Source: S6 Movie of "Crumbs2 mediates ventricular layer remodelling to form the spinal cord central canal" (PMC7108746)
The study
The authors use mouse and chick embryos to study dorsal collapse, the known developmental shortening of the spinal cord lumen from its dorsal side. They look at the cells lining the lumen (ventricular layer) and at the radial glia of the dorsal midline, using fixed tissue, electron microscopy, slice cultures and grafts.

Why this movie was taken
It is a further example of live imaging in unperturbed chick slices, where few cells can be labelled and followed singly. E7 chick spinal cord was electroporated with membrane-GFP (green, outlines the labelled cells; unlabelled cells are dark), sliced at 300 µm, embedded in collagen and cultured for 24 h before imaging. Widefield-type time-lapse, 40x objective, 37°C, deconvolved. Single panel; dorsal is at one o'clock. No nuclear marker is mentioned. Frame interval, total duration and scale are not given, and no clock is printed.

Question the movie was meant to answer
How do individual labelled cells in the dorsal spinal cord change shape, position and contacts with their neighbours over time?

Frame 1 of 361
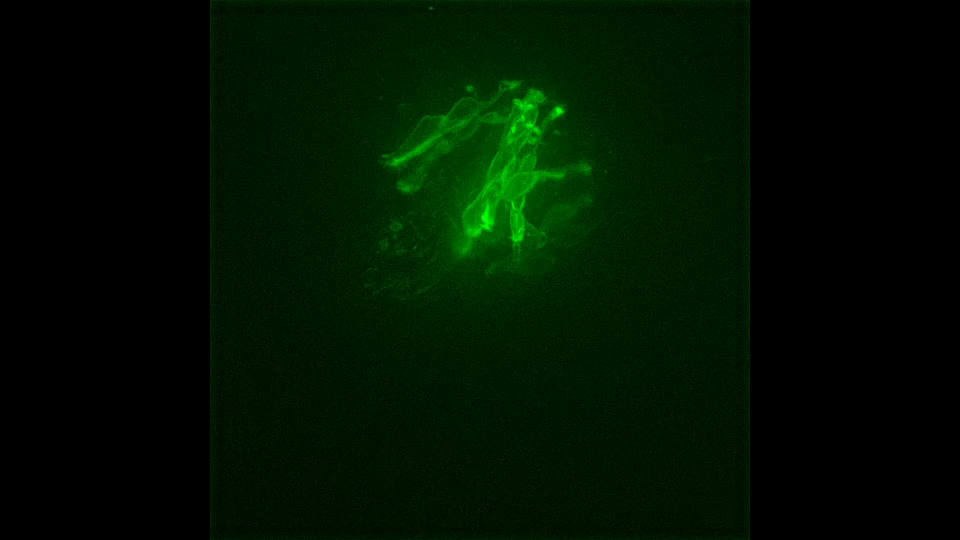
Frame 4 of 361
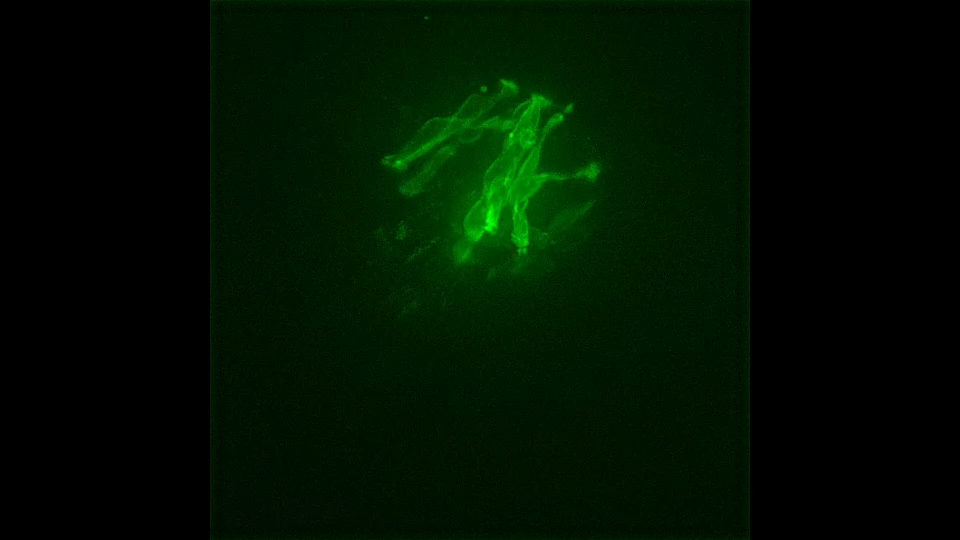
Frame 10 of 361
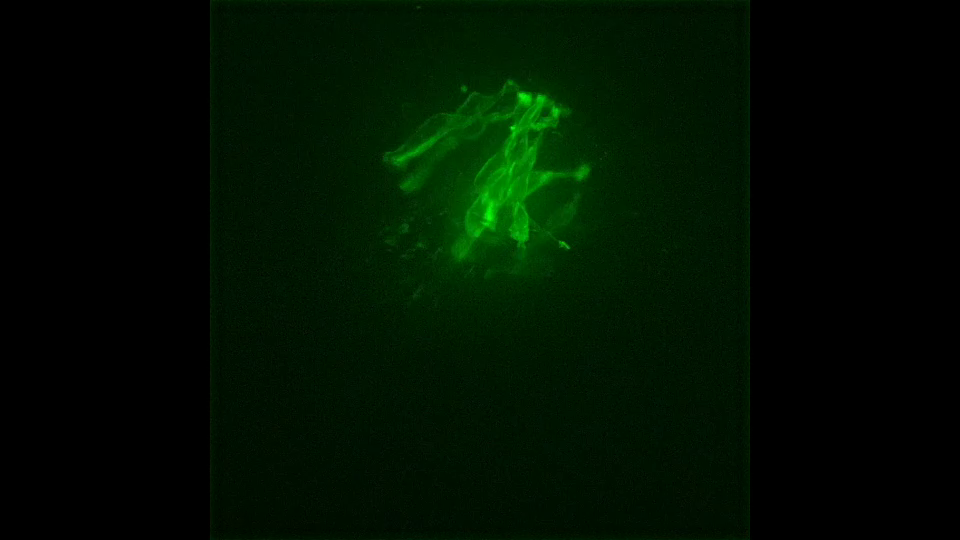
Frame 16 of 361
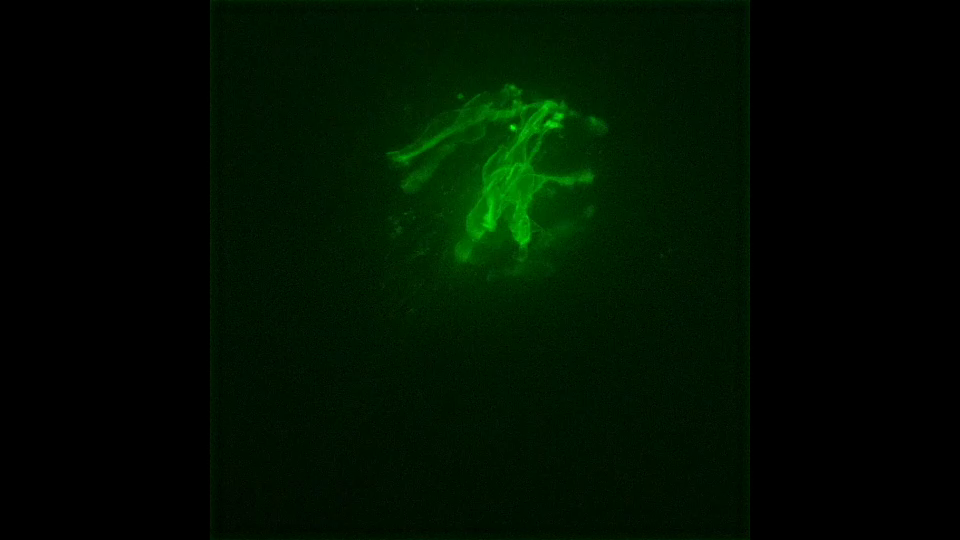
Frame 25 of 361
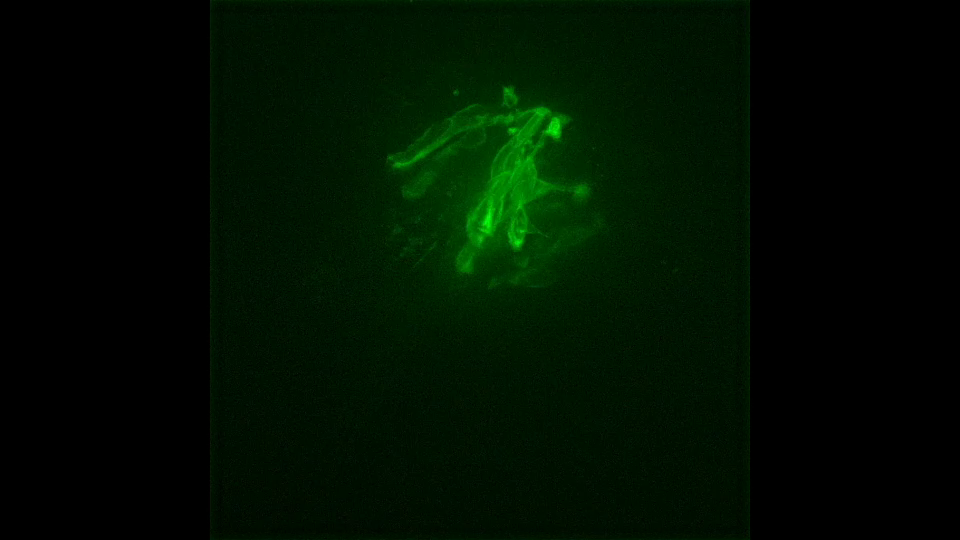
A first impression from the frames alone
The fan of labelled cells inverts: neighbours start joined dorsally and apart ventrally, and end close ventrally and apart dorsally. Seen: at frames 1-34 the oblique cells' dorsal ends reach the bundle's dorsal tip while their ventral ends lie far from it. Their dorsal strand breaks up around frames 112-145 and the cells turn upright. By frames 319-361 the remaining oblique foot lies near the bundle's row of feet, with no visible dorsal contact. The bundle tilts the opposite way, so rigid rotation of the slice does not explain it. Inference: the ventral ends are drawn together by a contracting, junction-linked surface while dorsal contacts are released, so cells pivot. This would be a single-cell view of how a shrinking lumen reorients its lining. Polarity is unproven, and the oblique cells dim, so the remaining foot may not belong to the first cell followed.

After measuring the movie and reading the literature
Slanted cell turns upright, but depth confuses it
In one chick spinal cord slice, one slanted cell beside the midline turns more upright and a strand linking its pair to the midline cells is lost, but the turning starts before the strand breaks, other cells fade from view, and nothing in the movie shows that a tightening inner surface causes it.

The main claim cannot be tested here: there are no z-stacks, no lumen or junction marker and no cut. The order test that could be run went against the idea that cells let go dorsally and then pivot.

What is seen is small: one of two slanted cells, in one slice. The movie holds about 121 real images, each shown three times, roughly ten minutes apart (inferred). The slanted structure is two cells. The shallower one drops out of view at about nine hours. The other steepens from 33 degrees to 54 by image 36 and to 62 by images 38-49, then hardly changes until its signal becomes poor. The dorsal strand, probably belonging to the cell that vanished, is last seen at image 36 and gone by 38. So most of the turning comes before the release. The midline bundle leans the other way by only about 12 degrees, unevenly. That still excludes rotation of the whole slice.

The ventral closing depends on what is measured. At one fixed level the gap halves, 75 to 38 pixels, and the early part is real movement of the slanted cell. Measured to the bundle's most ventral foot, the distance stays near 80 pixels for six hours and is 64 at twelve. It then jumps to 41 because that foot has faded and another corner is used. Against my reading, it continues from 43 to 18 with no such switch, partly because the bundle's edge swings outward. Signal in the slanted region more than halves in six hours while the bundle loses a quarter, and the authors say that cells in many recordings move in and out of focus. Tilt out of the plane may supply some of the turn.

A contracting surface is therefore neither shown nor excluded. The width of the bundle's foot row does not decide: it widens, then narrows again. Early turning with the strand still present would even fit a pull from below.

The one usable comparison, S3, is negative: its measurable cell keeps its angle and its outer feet stay within about ten percent.

The paper prints this slice in S3 Fig B', with one lateral cell drawn slanted and then upright and a shortening lumen line, and explains it as contact and ratcheting. It reports reorientation of dorsal nuclei from fixed tissue. Zebrafish work describes reorienting roof plate cells and proposes apical constriction. What is left as new is one cell's measured time course, too little to carry a mechanism.

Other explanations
1. Contracting, junction-linked surface draws feet together and pivots cells (first reader). About 0.2. For: approach at fixed level; turning begins while the dorsal strand is still present, as a ventral pull would allow; the authors' lumen line is shorter at 20 h. Against: foot-to-foot distance near 80 px for 6 h; a ventral foot of the same bundle separates from the main row before fading (by eye). Bundle foot-row width is indecisive: 14-17 px (images 0-16), 32-38 (56-80), back to 20 and 17 (112, 120), so it neither shows crowding throughout nor excludes late narrowing. No marker.

2. Depth change or slice flattening only. About 0.22. For: strong selective dimming, blur, no z-stack. Against: the lower cell steepens smoothly by about 29 degrees while its shaft is still coherent (0.73 to 0.64). Not excludable.

3. Rigid in-plane rotation or drift. Below 0.03: the lower cell steepens about 30 degrees while the bundle changes by 12 or less the other way.

4. Identity swap. Contributes to the impression, since the shallow upper cell is lost; does not explain the tracked lower cell.

5. Midline-cell thread pulls the foot (contact at 9 h in the legend). Unlikely as initiator: steepening from 33 to 62 degrees is complete by images 38-49, before 9 h.

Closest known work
Nearest: PMC7108746, the source (opened). Same slice in S3 Fig B', with the lateral cell drawn slanted and then upright; nuclear reorientation and delamination reported. Left as new: only the measured course of one cell's turning, and that most of it precedes the loss of the visible strand.
PMC3567028 (opened, passages): zebrafish roof plate cells re-orient to the dorsoventral axis and stretch as the lumen shrinks; apical F-actin constriction proposed. Differs: other species and cell type, lumen-tethered cells.
PMC6956438 (opened, passages): mouse ventricular-layer attrition in fixed tissue; no live turning of single cells in the passages read.
PMC8395932 (opened, passages): review; suggests mechanical tension in roof plate cells controls rearrangement.
PMC3989586: search result only, not opened.

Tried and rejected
Release-then-pivot, my first novel case: rejected by order (33 to 54 degrees before the strand is lost at image 38). Widening of the bundle foot row as evidence against contraction: withdrawn as decisive, because the row returns to 17-20 px at the end. Opposite bundle tilt as a strong sign: weakened, about 12 degrees and not steady. Rigid rotation: rejected. Duplicate and key frames: real, handled by sampling every third frame. Automatic y125 gap: unusable at images 0-60 and at the end. Whole-region angle: mixes two cells. Bundle-corner distance: reference switches at image 78. Thread-pulling as initiator: too late. 3D tilt: could not be tested.

